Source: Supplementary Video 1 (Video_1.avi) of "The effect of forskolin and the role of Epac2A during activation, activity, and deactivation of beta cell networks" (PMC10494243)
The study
The authors cut acute 140 µm pancreas tissue slices from wild-type mice and littermates lacking Epac2A, a cAMP-activated protein, load them with a calcium dye, and image many islet cells at once by confocal microscopy at 37°C. They test how glucose and the cAMP-raising drug forskolin affect beta cell calcium, and what Epac2A contributes.

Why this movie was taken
It is an example recording to help readers understand the calcium signals analysed. Pancreatic islet cells are stimulated with 12 mM glucose; no forskolin is mentioned. The genotype and the moment when glucose reaches the tissue are not stated. The dye is Oregon Green 488 BAPTA-1, brighter when cytoplasmic calcium rises. Left: average calcium signal. Right: the same field as F/F0, fluorescence relative to the first 100 frames, so brighter means above the starting level. The optical section is about 4 µm thick. The printed clock runs from 0.0 to 289.8 s. Scale bar 50 µm.

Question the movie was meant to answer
Does calcium in the islet cells change during exposure to 12 mM glucose, and if so when, in which cells, and with what pattern in time and space?

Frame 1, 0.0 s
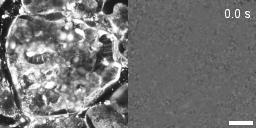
The islet is at its reference state, with no cell yet showing a calcium rise. It is a compact endocrine cluster about 200 µm across, bounded by a bright rim and set among exocrine tissue, probably acinar lobules. Dark gaps crossed by fine stripes inside it are probably capillaries holding stacked red cells. In mouse islets most cells are beta cells, but no marker here separates them from alpha or delta cells.

In beta cells generally, glucose metabolism raises ATP/ADP, closes KATP channels and depolarises the membrane. Voltage-gated channels then admit calcium, which triggers insulin exocytosis. Connexin 36 gap junctions pass depolarisation between neighbours, so calcium can spread through the islet as waves. cAMP, partly through Epac2A, amplifies this response. Here 12 mM glucose tests when cells activate and how well they coordinate.

The F/F0 view is nearly uniform, with only fine noise and no cell-shaped signal. Because each point is compared with its own first 100 frames, this shows no departure from the starting level, not absent calcium. The uneven brightness in the averaged view probably reflects dye loading and cell condition as much as calcium. Glucose may or may not have reached the tissue yet.

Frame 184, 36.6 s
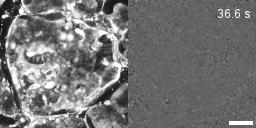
The islet stays quiet: over these 36.6 s no cell, group of cells or wave rises above its starting calcium level, and F/F0 shows only noise with no cell-shaped signal. The 100-frame reference period ended at about 20 s, so the later flatness is a real comparison with an earlier state. Large oscillations already under way would probably have shown as cells moving above and below their own average, so the beta cells are most likely still electrically silent. A steady, already raised calcium level would look equally flat, and very small or brief events could be lost in the noise.

If glucose has arrived, this quiet fits the known lag in beta cells, which must take up and metabolise glucose and close enough KATP channels to reach the threshold for calcium entry. In slices this commonly takes a minute or more. If it has not arrived, this is simply the resting islet; the movie cannot yet separate the two.

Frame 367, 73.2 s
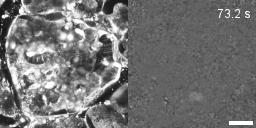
The first islet cells are now raising their cytoplasmic calcium while the rest stay quiet. A patch about 30 by 17-20 µm, enough for two to four cells, jumps above its starting level at about 43.5 s, within a second or so. It lies in the lower part of the islet, a few cell widths inside the rim. It then fires in short bursts, with peaks roughly 3-7 s apart and a deep dip near 54 s, and is still active at 73.2 s. From about 63 s a small neighbour toward the rim also flickers, more weakly. Nothing spreads further as a wave.

If these are beta cells, they have probably reached the KATP-closure threshold before their neighbours and begun bursts of calcium entry. Beta cells are known to differ in glucose sensitivity and activation delay. Neighbours with open KATP channels can draw depolarising current through gap junctions, which would keep the activity local. This fits glucose having arrived but does not prove it: an alpha or delta cell, or spontaneous activity, could look similar.

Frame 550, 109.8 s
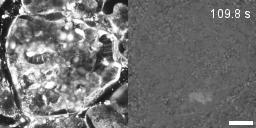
The active spot has recruited its neighbours into a small cluster that now fires as one. The first cells burst until about 77 s and once more near 82 s, then hold a steady level about half as high until 102 s. Meanwhile adjacent cells toward the nearest rim, already flickering before 73.2 s, keep firing small bursts about every 5 s. At 102.6-103.8 s both groups jump together, within about one second, to a higher level than either reached before, and they remain there at 109.8 s. The cluster now measures about 50 by 30 µm, enough for perhaps six to ten cells, while the rest of the islet stays at its starting level.

This abrupt joint step makes a lone alpha or delta cell less likely and favours electrical coupling over separate glucose arrival, although a shared cause is still possible. Probably enough beta cells here have closed their KATP channels that gap-junction current can bring them into step instead of being lost to silent neighbours. There is still no islet-wide wave.

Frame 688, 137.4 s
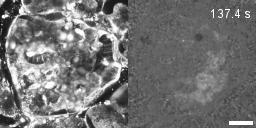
Beta cell recruitment has accelerated, and the small cluster has become a regional network, probably of a few dozen cells. Cells at both flanks of the cluster rise first, at about 112.5 s, cells deeper in the islet follow at about 115 s, and an arm across the islet joins at 118 s. This territory dims together at 125-127 s. A second burst then travels out of the first cluster: it starts there at 127 s, crosses the network at 128.5 s, reaches cells beside the large striped, probable capillary gap at 130 s and a patch beyond the gap at 132 s. That is roughly 20-30 µm/s. At 137.4 s these persist, while the arm has faded.

An ordered front with shared dimming favours gap-junction coupling among cells near threshold. The slow pace may reflect current lost to cells with open KATP channels. Most of the opposite half is still quiet.

One brightly loaded cell starts to lose its signal abruptly at 134.4 s, while tissue around it brightens faintly at 133.8-137 s. The speed suggests dye escaping, or the cell shifting, more than a fall in calcium.

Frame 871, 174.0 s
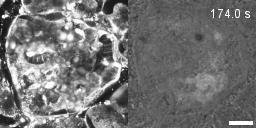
Beta cell activation is now multifocal, and the first burst crosses most of the islet. At 142.8 s cells just inside the upper rim raise calcium together with a new burst in the main cluster, across tissue that looks quiet in this plane. At about 144 s a patch inside the rim on the far side from the main cluster joins and fires again at 152 s. The main cluster dims at 149.4 s while the upper group stays raised, so the groups are not yet in step.

The next burst has a clear order. It starts in the main cluster at 156 s, reaches cells beside the large capillary gap and the band beside the smaller gap at about 158 s, the far-side patch at 159 s and the upper group at 161 s, roughly 30-40 µm/s. By 168.0 s the distant groups have largely faded, while the main cluster stays raised and begins a new burst at 173.6 s.

A travelling front supports gap-junction spread along chains of excitable cells. The simultaneous start at 142.8 s may reflect links out of plane or coincidence.

The cell that lost its signal does not recover while its neighbours look unchanged, so the loss is local; rupture with dye loss, or movement of that cell, is more likely than signalling.

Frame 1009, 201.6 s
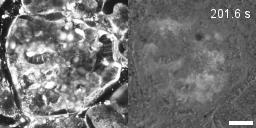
Beta cell activity now spans most regions of the islet, and the separate groups fire in the same bursts. The burst that began in the main cluster at 173.6 s passes the large-gap cells at 175 s, the band beside the smaller gap at 176 s, the far-side patch at 176.5 s and the upper-rim group at 177 s, roughly 40-50 µm/s and faster than the front near 160 s. It weakens by 183.0 s. A shorter burst follows at 186-190 s, without the main cluster leading: the far-side patch and gap-side cells start at about 186.5 s and the band last, at 189 s. Activity fades through 196.8 s and is broad again at 201.6 s, this time starting in the main cluster at 199 s and crossing the islet in two to three seconds. The main cluster stays above its starting level throughout.

This pattern suggests repeated bursts of calcium entry riding on a sustained rise. As more KATP channels close, intervening cells probably stop absorbing gap-junction current, so waves run faster and distant groups are drawn in sooner. Wave starting points differ from burst to burst, so no single group yet paces the islet. Coordination remains incomplete: the lower region farthest from the main cluster is mostly quiet.

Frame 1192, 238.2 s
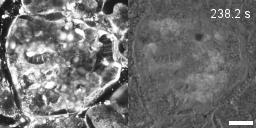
Beta cells have moved from recruiting new territory to repeated activity within the existing network. Calcium is low across most active regions at 213.6 s. A new burst starts in the first-active cells at the bottom of the main cluster at about 219.5 s, crosses the cluster by 220.2 s, and reaches the gap-side cells at 221 s and the upper-rim group by 221.7 s, roughly 70 µm/s. It stays broad through 226.2 s. Central cells that began rising in recent bursts now join more strongly and link the band beside the smaller gap with the large-gap group. Most regions weaken by 232.2 s. The next burst begins at the opposite end: the far-side patch and the upper-rim group rise at about 237.7-238.2 s, before the main cluster.

The ordered spread makes electrical coordination more convincing. Its speed is close to the 74-98 µm/s measured for plateau waves in slices (PMC3554663). Voltage-gated calcium entry probably drives each rise; clearance and repolarising potassium currents would end it. The change of starting point means the earliest cells are not a fixed pacemaker. The main cluster stays above its starting level throughout, consistent with bursts on a sustained elevation. The lower region farthest from it remains mostly quiet. Faint outlines along the islet rim more likely reflect slight tissue movement than calcium.

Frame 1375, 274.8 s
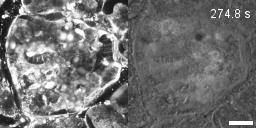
The beta cells keep bursting within the established network, but the waves now come from different ends of it. The burst begun at the upper rim and far side reaches the main cluster at 239.8 s and the large-gap cells at about 240.5 s, is broad at 244.2 s and weakens by 250.2 s. The next starts at the bottom of the main cluster at 257 s, reaches the upper-rim group and gap-side cells by about 259 s, and stays high for some 10 s. It then declines, most clearly in the main cluster, by 274.8 s, when cells beside the large gap remain comparatively bright. A small central patch joins both bursts and peaks twice within the second, about 5 s apart, so faster firing can sit inside one slow burst.

The main cluster and gap-side cells never return fully to their starting level, which fits bursts of voltage-gated calcium entry on a sustained plateau, the pattern known from beta cells in mouse slices (PMC3554663). Slice work also reports that waves under glucose start from varying cells and take varying paths (PMC8139480). Burst starts about 18 s apart suggest a shared rhythm. The lower region farthest from the main cluster carries only a faint copy of it, perhaps out-of-focus light, so its cells may be below threshold, poorly coupled or not beta cells.

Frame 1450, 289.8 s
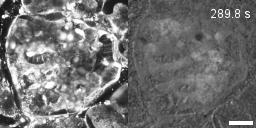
The beta cells fire one more coordinated burst, and the recording ends with the network still active. Calcium is low but above its starting level at 277.2 s. The far-side patch rises at about 279.4 s, the upper-rim group, the band beside the smaller gap and the first-active cells at the bottom of the main cluster at about 280 s, the body of the main cluster at 281.1 s and the large-gap cells last, at 282-282.5 s. Calcium is high at 282-287 s, then declines through 289.8 s. The patch of one or two cells below the upper-rim group joins again, as in each burst since it was recruited, and lingers.

Two starting regions and a late meeting zone beside the large gap suggest waves converging through the gap-junction network, although links out of plane could contribute. The main cluster's last bursts start about 18-24 s apart, which strengthens the case for a slow shared rhythm, with faster peaks possible within it.

Over the movie, calcium changes from quiet to local activity at about 44 s, spreads regionally after 112 s, then oscillates on a plateau, carried by waves that become faster and vary in origin. Delayed, staggered recruitment fits a 12 mM glucose response, but glucose arrival, cell identity and Epac2A's role remain untested here.

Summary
In beta cells generally, glucose metabolism raises ATP/ADP and closes KATP channels. The depolarised membrane admits calcium, which triggers insulin exocytosis, and connexin 36 gap junctions help neighbours fire together. The islet here fits that sequence, although only calcium was measured and beta cell identity is assumed.

The islet cells stay at their starting calcium level until about 43.5 s, when a patch of two to four cells rises and fires short bursts. At 103 s it and adjacent cells jump together. A regional network forms at 112-137 s, and distant groups near the upper rim and on the far side join at 143-145 s, at first out of step (149.4 s). From about 156 s, bursts cross the islet as waves, roughly 30-40 µm/s at first and about 70 µm/s by 220 s. Early waves mostly start in or near the main cluster; those near 238 and 280 s begin at the upper rim and far side. The main cluster stays above its starting level between peaks, consistent with bursts on a plateau. Gap-junction coupling probably carries the waves. The lower region farthest from the main cluster stays mostly quiet.

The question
Largely answered for timing and pattern. Calcium is flat at 0.0 and 36.6 s, locally raised at 73.2 s, regional by 137.4 s, multifocal by 145 s and oscillating across several regions at 200-289.8 s. Nearly half of the islet section shows a clear rise at some time. The pattern is delayed, staggered recruitment from one small cluster plus separate groups, then bursts about 20 s apart (18-24 s) that spread as waves lasting about two to three seconds, with changing origins. Coordination stays incomplete.

The movie cannot give the true delay or prove that glucose was the cause, because glucose arrival is unmarked and there is no control. In slices at 12 mM the first cell typically responds after about 93 s and half of the cells within 40 s more (PMC3554663). The movie also cannot identify cell types, resolve the fastest events reliably or test Epac2A, since the genotype is unstated and no comparison is shown.

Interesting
1. The first active patch lies within the later main cluster and often, but not always, leads the waves. Its cells may be more glucose-sensitive, or glucose may reach them sooner. In isolated islets, first responders are more excitable and less coupled to their neighbours (PMC9506623). The early lead is clear; the cause is uncertain. Repeated stimulation with a tracer dye in the perfusate would separate these.

2. Waves speed up as recruitment proceeds, approaching the roughly 80-90 µm/s known from plateau waves in slices (PMC3554663, PMC8139480). Intervening cells may shunt current until their KATP channels close. Confidence is moderate, because one plane hides some paths and the speed fits are loose. Faster volumetric imaging, with gap-junction block or connexin 36 loss, would test this; low-dose KATP blockers should hasten the speed-up.

3. A brightly loaded cell loses much of its signal within about 5 s from 134.4 s and never recovers, while tissue around it brightens briefly. Rupture with dye escape fits best; a local shift of that cell is possible, and a calcium fall is less likely because the loss is sudden and one-way. A ratiometric indicator, z-stacks and a membrane-impermeant death dye would decide.

